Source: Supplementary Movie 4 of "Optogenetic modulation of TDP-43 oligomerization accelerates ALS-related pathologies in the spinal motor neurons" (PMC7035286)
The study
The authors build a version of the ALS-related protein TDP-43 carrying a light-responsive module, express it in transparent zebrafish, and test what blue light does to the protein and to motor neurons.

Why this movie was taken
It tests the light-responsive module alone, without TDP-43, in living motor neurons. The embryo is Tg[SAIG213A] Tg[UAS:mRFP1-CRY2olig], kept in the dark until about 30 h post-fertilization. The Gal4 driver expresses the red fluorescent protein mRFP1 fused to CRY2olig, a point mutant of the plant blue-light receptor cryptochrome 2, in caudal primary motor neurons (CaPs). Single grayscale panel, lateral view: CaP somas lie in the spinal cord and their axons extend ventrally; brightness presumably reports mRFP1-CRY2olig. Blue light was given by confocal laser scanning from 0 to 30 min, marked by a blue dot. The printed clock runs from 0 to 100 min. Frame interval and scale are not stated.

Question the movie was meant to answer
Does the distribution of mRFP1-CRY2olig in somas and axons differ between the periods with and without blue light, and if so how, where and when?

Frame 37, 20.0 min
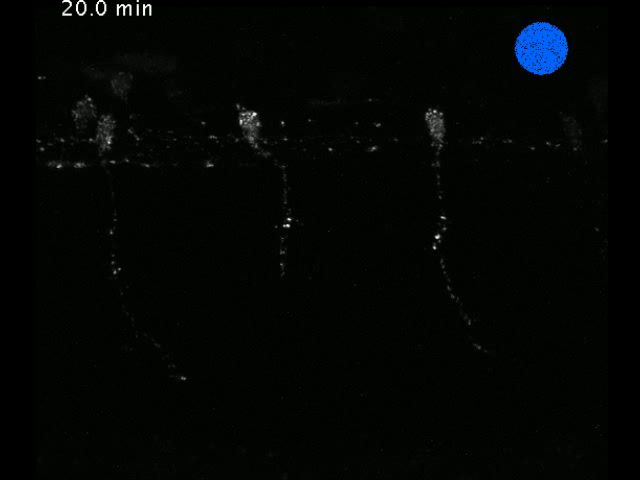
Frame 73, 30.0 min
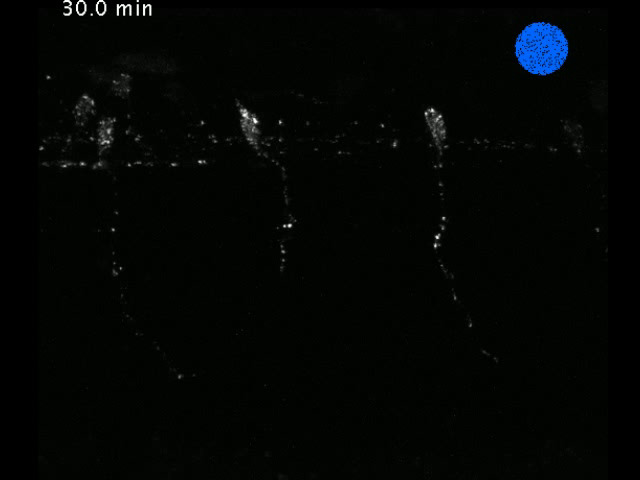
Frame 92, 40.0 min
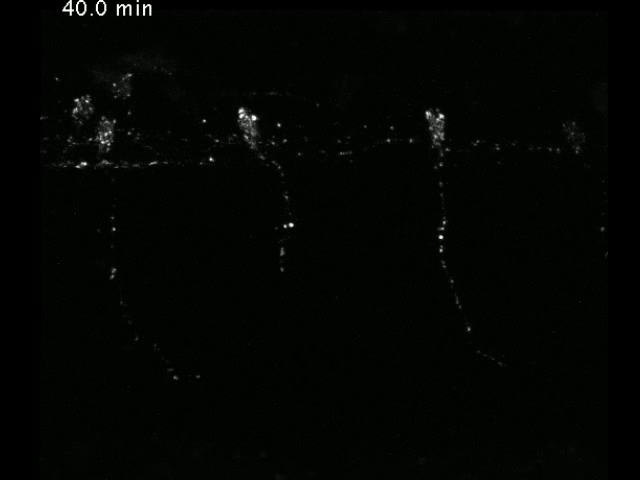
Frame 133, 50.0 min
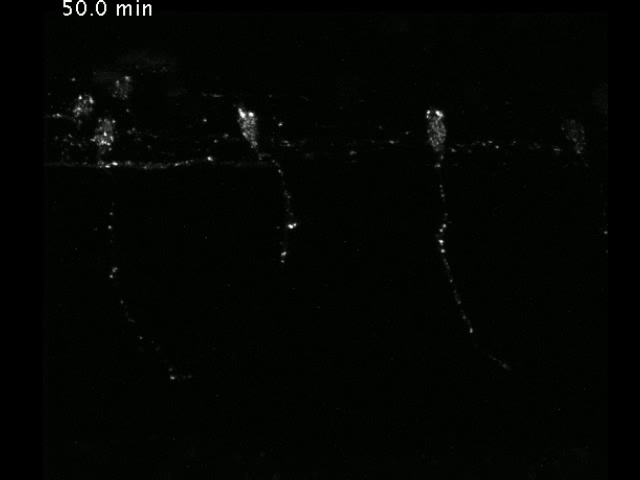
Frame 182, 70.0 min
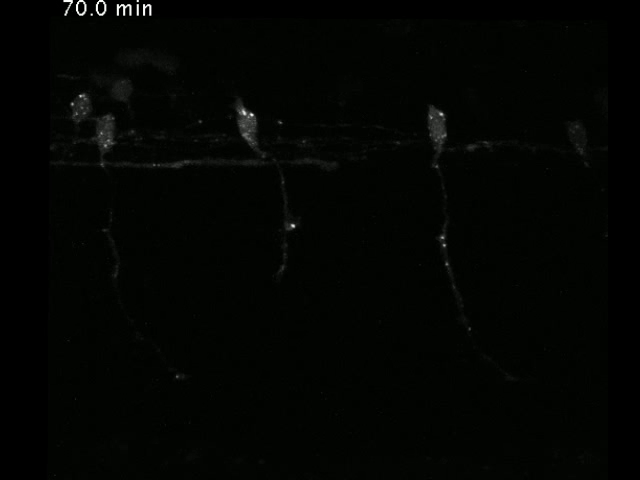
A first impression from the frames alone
Clusters persist for about 20 min in the dark, then mostly dissolve over the next 20 min. Seen: CaP foci are about as strong at 40 and 50 min as at light-off (30 min), then shrink at 60 min and have largely given way to diffuse signal at 70 min. Established: single CRY2 molecules revert roughly exponentially in the dark. Inference: a delay followed by faster loss suggests a threshold, with clusters holding together until too few active molecules or contacts remain. Assembly and disassembly would then occur at different active fractions (hysteresis).

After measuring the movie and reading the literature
Light-made protein clumps outlast the light
In motor neurons of one zebrafish embryo, most clumps of a light-sensitive plant protein (58 of 87 tracked) were still at least 80% as strong 20 minutes after the blue light was marked off and then faded gradually, while many in thin spinal cord fibres faded sooner.

Three tests that a threshold claim needs cannot be run here: sampling every minute, varying light dose or expression, and measuring how much CRY2 is active. The movie is 11 images of one embryo at 10 min spacing.

What is seen is narrower than the first reader's claim. In 3 of 3 soma regions the spot-bound share of signal peaks at 40 min, is near the 30 min level at 50 min and falls from 60 min. Of 87 foci picked at the marked light-off, 58 keep at least 80% of their strength 20 min later. The exceptions matter: 17 are already below half, 10 of them in cord fibres, and the middle axon as a whole declines without a plateau. Dissolution by 70 min is also uneven: 5 of 19 soma, 16 of 26 axon and 13 of 17 cord foci are below half. Some apical soma foci last to 90-100 min. Bleaching and clipping do not account for this, and diffuse filling returns as spots fade.

Is there a true delay? My spot score understates partial clustering, so I recalibrated it with image mixtures and four reference images. Counting from 30 min, a delay beats an exponential in 11 of 12 soma tests but in only 2 of 8 axon tests. The 30 min image itself carries the blue dot, and Supplementary Fig. 3 draws the blue bar across it. If activation ran until nearly 40 min, delay wins in 8 of 12 soma and 1 of 8 axon tests, and a straight line fits the soma mean best. A lag of 10-20 min is therefore likely in somas and not established in axons. Hysteresis is untested.

The likeliest cause, inferred, is avidity: molecules in multivalent clusters hold together while single members revert. The same mutant in cultured cells formed large clusters lasting over an hour in the dark, while small ones vanished within 10 min. Against a simple size rule, starting strength did not order survival here. Light timing remains a serious rival, since the strongest soma foci brighten from 30 to 40 min.

The source paper says that clusters gradually disappear after illumination and displays this time series in Supplementary Fig. 3, without quantifying a lag. Its Figs 2-4 hold no CRY2olig dark recovery, nor do the two other movies opened. This is an unquantified detail of a displayed result, of a known kind.

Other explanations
1. Light-off timing: the blue dot and the bar in Supplementary Fig. 3 cover the 30 min image, so activation may run into the 30-40 min interval. About 0.2 as main cause. For: brightening from 30 to 40 min. Against: from 40 min, 8 of 12 soma tests still prefer a delay, although 4 do not. 
2. True threshold with hysteresis: about 0.12. For: soma plateau. Against: gradual, compartment-dependent loss; only 2 of 8 axon tests show a delay; active fraction never measured. 
3. Nonlinear readout (projection, 8-bit display, unresolved small clusters): about 0.13. For: the raw score is convex and axon fits depend on the reference image. Against: soma plateau survives recalibration with four references. 
4. Bleaching, focus or drift: about 0.05. Against: soma totals and refilling of diffuse signal.

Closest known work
Nearest: PMC5601944 (opened): same E490G mutant; large clusters last at least 1 h in dark, smaller ones dissociate within 10 min, avidity proposed. Differs: COS7 cells, brief pulses. Left as new: only the 10-min time course in zebrafish motor neurons and the uneven loss between somas, axons and cord fibres, in one embryo. 
PMC5482817 (opened): CRY2olig clusters in HeLa cells disassemble after 1 s light; half-times measured, no lag stated in the parts read. 
PMC9763335 (opened): CRY2olig(535) on synaptic vesicles; worm swimming recovers in 15-20 min (tau 6.35 min), fitted as a plateau followed by one-phase association; behavioural readout. 
PMC8936469 (opened): CRY2olig control inclusions dissociate after 12 h light; none by 48 h. 
PMC8012537 (opened): authors' review; no dark kinetics in matched passages. 
Taslimi 2014, the original CRY2olig paper, was not found by search and was not read.

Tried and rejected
Treating 301 frames as independent (11 images). Raw top-hat score as linear (convex). A general delay in axons (2 of 8 tests from 30 min, 1 of 8 from 40 min). Size ordering of survival (no clean order across terciles). Choosing foci only at 40 min: repeated with foci chosen at 30 min, and the soma and axon plateau and early cord loss remained. Left-axon and cord region fractions were too noisy to fit. Bleaching and clipping not supported.

